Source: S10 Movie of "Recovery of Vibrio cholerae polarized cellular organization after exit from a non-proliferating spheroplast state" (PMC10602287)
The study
V. cholerae is normally a curved rod-shaped bacterium. In L-arabinose it turns into non-proliferating, wall-deficient spherical cells called spheroplasts. The authors incubate cultures with 0.2% L-arabinose for 7 to 10 h, wash it out, and film single cells by live microscopy to follow their shape and internal organization afterwards.

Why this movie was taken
It is one of several bright-field examples used to describe and classify how individual spheroplasts behave once L-arabinose is gone. The cells are derivatives of strain N16961; no mutation, drug or fluorescent marker is given for this movie. They sit on an agarose pad of M9 minimal medium (with fructose and thiamine) at 30°C. Single grey-scale panel; each bright-field image is computed from a stack of 32 focal planes spanning 1.6 µm below to 1.6 µm above focus. One frame every 5 min, 102 frames, so about 8.4 h. No clock or scale bar is visible in the first and last frames.

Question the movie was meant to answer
What happens to the shape, size and number of the cells over time after L-arabinose is removed, and by what visible steps?

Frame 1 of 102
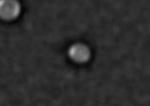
The cell at the centre is a *V. cholerae* spheroplast, still in the wall-deficient state that L-arabinose induced: its outline is almost round, with no trace of the curved rod. Normally the peptidoglycan mesh between inner and outer membranes bears turgor and holds the rod shape. In rods generally, MreB-directed synthesis extends the side wall, while FtsZ-directed synthesis builds the septum that splits the cell. With too little wall, membrane tension and turgor pull the cell toward a sphere, and it stops proliferating.

L-arabinose is now gone, and the pad supplies fructose as carbon source. The experiment asks whether such a cell can resume growth, rebuild a wall and recover a rod without an existing rod as template, and whether it divides before or after its shape is restored, or instead lyses.

The cell is intact, with a sharp edge and refractile contents, and shows no protrusion or constriction. In antibiotic-induced *V. cholerae* spheres the periplasm gathers into one compartment that often pushes the cytoplasm aside (PMC4401780). In a sibling film with compartment reporters, the refractile body is the cytoplasm, and such a periplasm is a non-refractile crescent beside it. No obvious crescent flanks this cell, so any enlarged periplasm is small or lies above or below it. The brighter patch against one side is probably denser material within the cytoplasm. A second, larger spheroplast, partly out of view, also has uneven contents, so the starting cells differ in size.

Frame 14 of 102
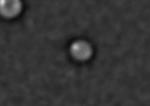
The spheroplast is still in a lag: about 65 min after filming began it remains a single, nearly round cell of essentially the same size, with no bulge, elongation or constriction. Its slight ovalness has not increased, so it was not the start of reshaping. Intact edges and retained refractility show no sign of lysis.

The cell's interior does change. One refractile patch near the envelope gave way to two or three peripheral patches, then to a single one again. The contents are therefore probably mobile, or the cell is rotating; small focus differences could add to this flicker. Dense material anchored at one site on the envelope is unlikely.

The cell may be readjusting its metabolism to fructose and restarting peptidoglycan synthesis, since new wall would have to accumulate before shape could change, but bright-field cannot show this. The larger neighbour also stays round, with a less refractile centre than at the start.

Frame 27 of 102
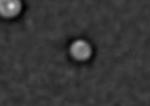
The spheroplast is still in its lag. About 130 min into filming it remains one round cell of unchanged diameter, with no bulge, elongation or constriction. A wild-type rod would probably have divided at least once on this medium by now, so net growth seems still to be held back. Its intact edge and steady refractility argue that the envelope is withstanding turgor. Any wall repair under way has not yet imposed a direction on growth.

Inside, the refractile patch shifts back and forth along one side of the periphery, splits briefly in two, and is now fainter and more diffuse. Because it reverses direction, steady rotation of the cell is unlikely; mobile contents or irregular rocking fit better. What the patch consists of remains unknown.

The neighbour also stays round, but its uneven contents now show one compact refractile spot near the centre in projection. This could be a dense body lying above or below mid-cell, and it need not signal recovery.

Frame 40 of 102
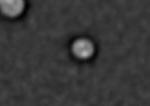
The spheroplast is still in its lag. About 195 min into filming it remains a single round cell of essentially unchanged diameter, with no bulge, elongation or furrow. Its sharp edge and retained refractility show that the envelope is still intact, but survival alone does not show that wall synthesis has resumed.

The contents keep rearranging. Two refractile patches now often lie on roughly opposite sides of the cell, at times merging into one or fading, and they appear around much of the periphery. The earlier impression that they were confined to one side therefore no longer holds. Mobile cytoplasmic bodies, or tumbling of an unevenly filled sphere, could both explain this at 5-min sampling. Two patches need not mean two nucleoids or a coming division, since no furrow accompanies them.

The neighbour's compact central spot became a streak, returned, then dispersed while the cell stayed round, so it too was transient rather than a step toward recovery.

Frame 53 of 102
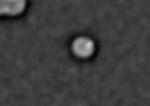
The central spheroplast is still in its lag about 260 min into filming: it remains one round cell, at most about 2% wider than before, with no lasting bulge or furrow. Its refractile material keeps moving around the periphery, ending as one compact patch, so the internal movement still does not predict a shape change.

The neighbour has now left the spherical state. It was round until about 205 min; one side flattened by 215–225 min and turned into a concave bay at 230–235 min. A lip of refractile cytoplasm then grew across the mouth of the bay, and the pocket behind it faded by 255 min, leaving a long, shallowly indented margin. In a sibling film with compartment reporters, the same sequence of flat side, bay and closed pocket is the cytoplasm folding around an enlarged periplasm. This neighbour is therefore probably engulfing its periplasmic compartment, although most of the cell is out of view, and an outgrowth beside a notch could look alike. It stays refractile, which argues against lysis. The two cells' lags differ.

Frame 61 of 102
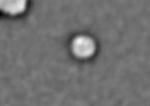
The central spheroplast has begun to grow after its long lag. At about 300 min it is still a single, nearly round cell with no bulge or furrow, but its diameter has risen steadily by roughly 7% since 260 min, and its surrounding halo has moved outward by the same proportion, so brightening does not explain the rise. The cell enlarges on all sides, as expected if metabolism and membrane synthesis resume before wall synthesis gains a direction. Slow osmotic swelling, or cytoplasm expanding into surrounding periplasm, are alternatives. The sharp edge and retained refractility show no lysis, and no concave bay forms, so this cell is not taking the neighbour's route.

Its refractile patch left one side, became a streak near mid-cell, then reappeared compact on another side, so the contents remain mobile.

The neighbour keeps deforming: its straight, indented margin has become an angular, uneven lobe with an oblique flank. This continued remodelling supports local, uneven envelope expansion, but a rod axis or completed division is still not visible.

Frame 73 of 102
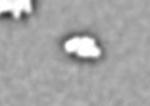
The central spheroplast has broken symmetry and begun directional growth. It first kept enlarging as a near-sphere, reaching a diameter about 15% above its lag size by 315 min, then became angular by 320 min and by 330 min was pushing out shoulders at two roughly opposite, offset sites. Clefts beside them deepened through 360 min, and a faint third dip appeared between two lobes from about 355 min. The cell is now about 1.5 times its length at 310 min, with its short axis slightly narrower.

Because turgor rounds an unsupported membrane, sustained lobes and clefts suggest that new peptidoglycan is being inserted locally. MreB-directed synthesis is the likely driver: in a sibling film with the MreB inhibitor A22, a spheroplast formed no rod-like arm. The clefts could be early constrictions or simply gaps between outgrowths; the lobes remain joined, so division is not established. No non-refractile bay or pocket appeared before or during the outgrowth, so this cell reshaped without visibly engulfing periplasm.

The neighbour, ahead by roughly 100 min, has grown a narrow finger flanked by clefts, so both cells are recovering through several outgrowths rather than by stretching into one rod.

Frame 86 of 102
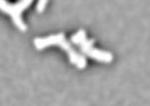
The central spheroplast's lineage has divided before regaining a rod shape. The cell roughly doubled in length between 360 and 405 min while little widening occurred, so growth is now fast and directional. A furrow between the two halves appeared by about 390 min, was deep by 405 min, and by 415 min the halves' inner ends were sliding past each other. That independent movement argues for completed separation, though a fine tether could be missed. FtsZ is the presumed agent: in a sibling film of an *ftsZ84* cell at 42°C, spheroplast arms grew into long looping filaments with no visible separation.

The three concavities had different fates. The two flanking clefts were gaps between outgrowths: they persist as a bend in one daughter and a notch in the other. The third, shallower dip between them deepened steadily from 370 min and became one side of the furrow.

Both daughters are misshapen but have narrow, rod-like arms; one is bent, the other carries side lobes. Wall synthesis has probably regained control of width locally, without one common axis.

The neighbour's finger has lengthened into a curved branch, with a second arm nearby. Whether that arm is a separate daughter is unclear.

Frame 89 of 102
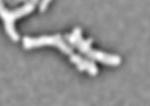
Both daughters are still elongating fast, each gaining roughly a third in length over 15 min (now about 440 min), with their rod-like arms staying narrow. Growth therefore goes mainly into length, which suggests that side-wall synthesis, probably MreB-directed, now holds width in the arms. The blunt lobes and small spur on one daughter persist without clear enlargement, so these parts of the misshapen envelope seem to be carried along rather than remodelled into rod.

The bent daughter has a narrower, fainter neck between its long arm and its lobed end, clearer over the last two frames, and the other daughter shows a weaker narrowing where its arm leaves the lobed body. These could be early septa that would split rod from irregular remainder, but both cells still look continuous. Lower display saturation also makes the necks easier to see.

The neighbour's branch has lengthened and its tip now almost meets the bent daughter. The adjacent arm remains set apart by a gap, though any junction lies out of view.

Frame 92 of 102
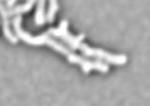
Both daughters keep growing fast, lengthening by roughly a third in 15 min (now about 455 min), and growth is not confined to the clean arms. One daughter's spurs move apart without clearly enlarging, and the other's lobed end extends a rod-like tip beyond its side bump. This corrects the earlier view that the lobed parts were merely carried along: wall is probably being inserted in the stretches between protrusions, while the protrusions themselves, perhaps made of less active wall, stay as leftovers.

The bent daughter's arm met the neighbour's branch by 445 min; its tip then turned aside and came to lie alongside the branch. Growth force against an obstacle, rather than active steering, probably bent it. This daughter's neck lengthened instead of simply pinching shut, so the whole neck is not a septum. A sharp, slightly offset step where it meets the lobed end could be a division site, but separation is unproven.

Two more arms from the neighbour's side have extended toward these cells, so its recovering mass is spreading too.

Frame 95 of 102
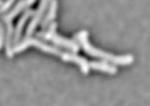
The spurred daughter has now divided again, separating its straighter, rod-like arm from the misshapen remainder. A gap opened between them by about 460 min, and by 465 min the arm's inner end had swung outward beside the second spur, so the two parts now move independently. This supports septation, presumably FtsZ-directed, at the narrowing noted around 440 min. The new cell has fairly even width but a bent, blunt inner end, so inheritance of shape is improved rather than perfect. Repeated growth and division thus probably confine the old, distorted envelope to fewer descendants.

In the other daughter, the step beside the lobed end did not open. A narrow break instead appears between the side bump and the rod-like tip, a better candidate for its next division, though separation is unproven.

The neighbour's arms keep lengthening and pack into nearly parallel rods, pressing on the bent daughter's arm. That arm's smooth curve sharpens into a kink at or close to the daughter's original bend, the one left by an early cleft of the spheroplast. Crowding probably aligns the rods; the kink could be a septum or simply buckling.

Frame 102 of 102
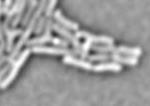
The recovered lineage is now proliferating, and most of its descendants are rods of nearly even width. By about 490 min the bent daughter's side-bump cell had slid past its former rod-like tip, so the break seen at 470 min was a real division; that bump now forms a cell pole. The step beside the lobed end, doubtful earlier, also opens by 500 min as the long arm shifts out of line. The arm cell folded into a sharp V by 480 min before appearing as shorter pieces, so the fold was probably a division site giving way under crowding.

Growth pushes these cells into side-by-side rows, and the lowest one already narrows at mid-length. The kink at the bent daughter's original bend separates two straight rods from about 485 min, favouring septation over buckling; an angle left by the spheroplast is thus probably resolved by dividing there. The spurred remainder seems to keep its first spur, making a three-armed outline where it meets the neighbour's rods. A second such outline appears farther out at 500–505 min, probably from touching cells.

Overall, the sphere recovered by lag, swelling, several outgrowths, then repeated elongation and division. Rod shape emerged over generations rather than in the original cell, and no lysis was evident.

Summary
*V. cholerae* cells keep their rod shape because peptidoglycan bears turgor. Spheroplasts with too little wall round up. Here the central spheroplast stayed a single intact sphere of nearly constant size for about 260 min, although its refractile contents kept moving. It then grew as a near-sphere, its diameter rising about 15% by 315 min, became angular at 320 min and put out opposite, offset lobes from 330 min. Such lobes imply local reinforcement of the envelope, presumably by new peptidoglycan, though wall synthesis was not imaged. The cell roughly doubled in length between 360 and 405 min, a furrow formed by 390 min, and two misshapen daughters were moving independently by 415 min. Their narrow arms elongated by roughly a third or more every 15 min, and further divisions from about 460 min separated rod-like cells from irregular remainders. By 505 min most visible descendants were rods of nearly even width, packed side by side. The larger neighbour flattened from about 210 min, formed a bay that closed by 255 min, and also produced arms, then rods. No lysis was evident.

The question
The movie answers clearly for the central cell. Its spheroplast recovered by a round lag (frames 1–53), uniform swelling (53–64), several outgrowths (65–73), elongation and a first division (73–84), then repeated growth and division (89–102). One cell became two before any rod had formed, then many; rod shape emerged over generations. Width narrowed from sphere to rod-like arms while length rose. No non-refractile bay or pocket formed in this cell, so it recovered without visibly folding its cytoplasm around an enlarged periplasm, a step that a sibling film with compartment reporters does show.

The answer is partial in other respects. The final cell number is uncertain because the two lineages touch, and septa cannot be confirmed without a membrane marker. The neighbour, largely out of view, probably took the engulfing route before making arms. Two cells cannot show how common each route is.

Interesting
1. The two spheroplasts left the lag about 100 min apart, the larger one first, and apparently by different routes. A larger cell may hold a larger condensed periplasm for its cytoplasm to fold around, or the difference may be chance. The timing difference is clear; the neighbour's engulfment is probable and its link to size a guess. Measure periplasmic volume with a reporter in many spheroplasts and relate it to lag and route.

2. Spurs and bumps persisted without clearly enlarging while stretches between them lengthened, and one bump became a cell pole. Old or inert wall may be diluted among descendants rather than remodelled. Persistence is fairly certain, inertness is not. Pulse-chase labelling with fluorescent D-amino acids would show where wall is old or new.

3. The spheroplast grew along several axes, and divisions fell at a dip between lobes and later at a daughter's bend. Recovering giant *E. coli* protoplasts likewise take irregular shapes with three or more poles, and FtsZ gathers at their constrictions (PMC6463199). In sibling films, a cell on the MreB inhibitor A22 made a closing pocket but no arms, and an *ftsZ84* cell at 42°C made arms but no visible separation. Arm growth and division thus look separable. What picks the division sites here is a guess; imaging tagged FtsZ with a membrane dye could test whether concave envelope recruits it before the furrow forms.

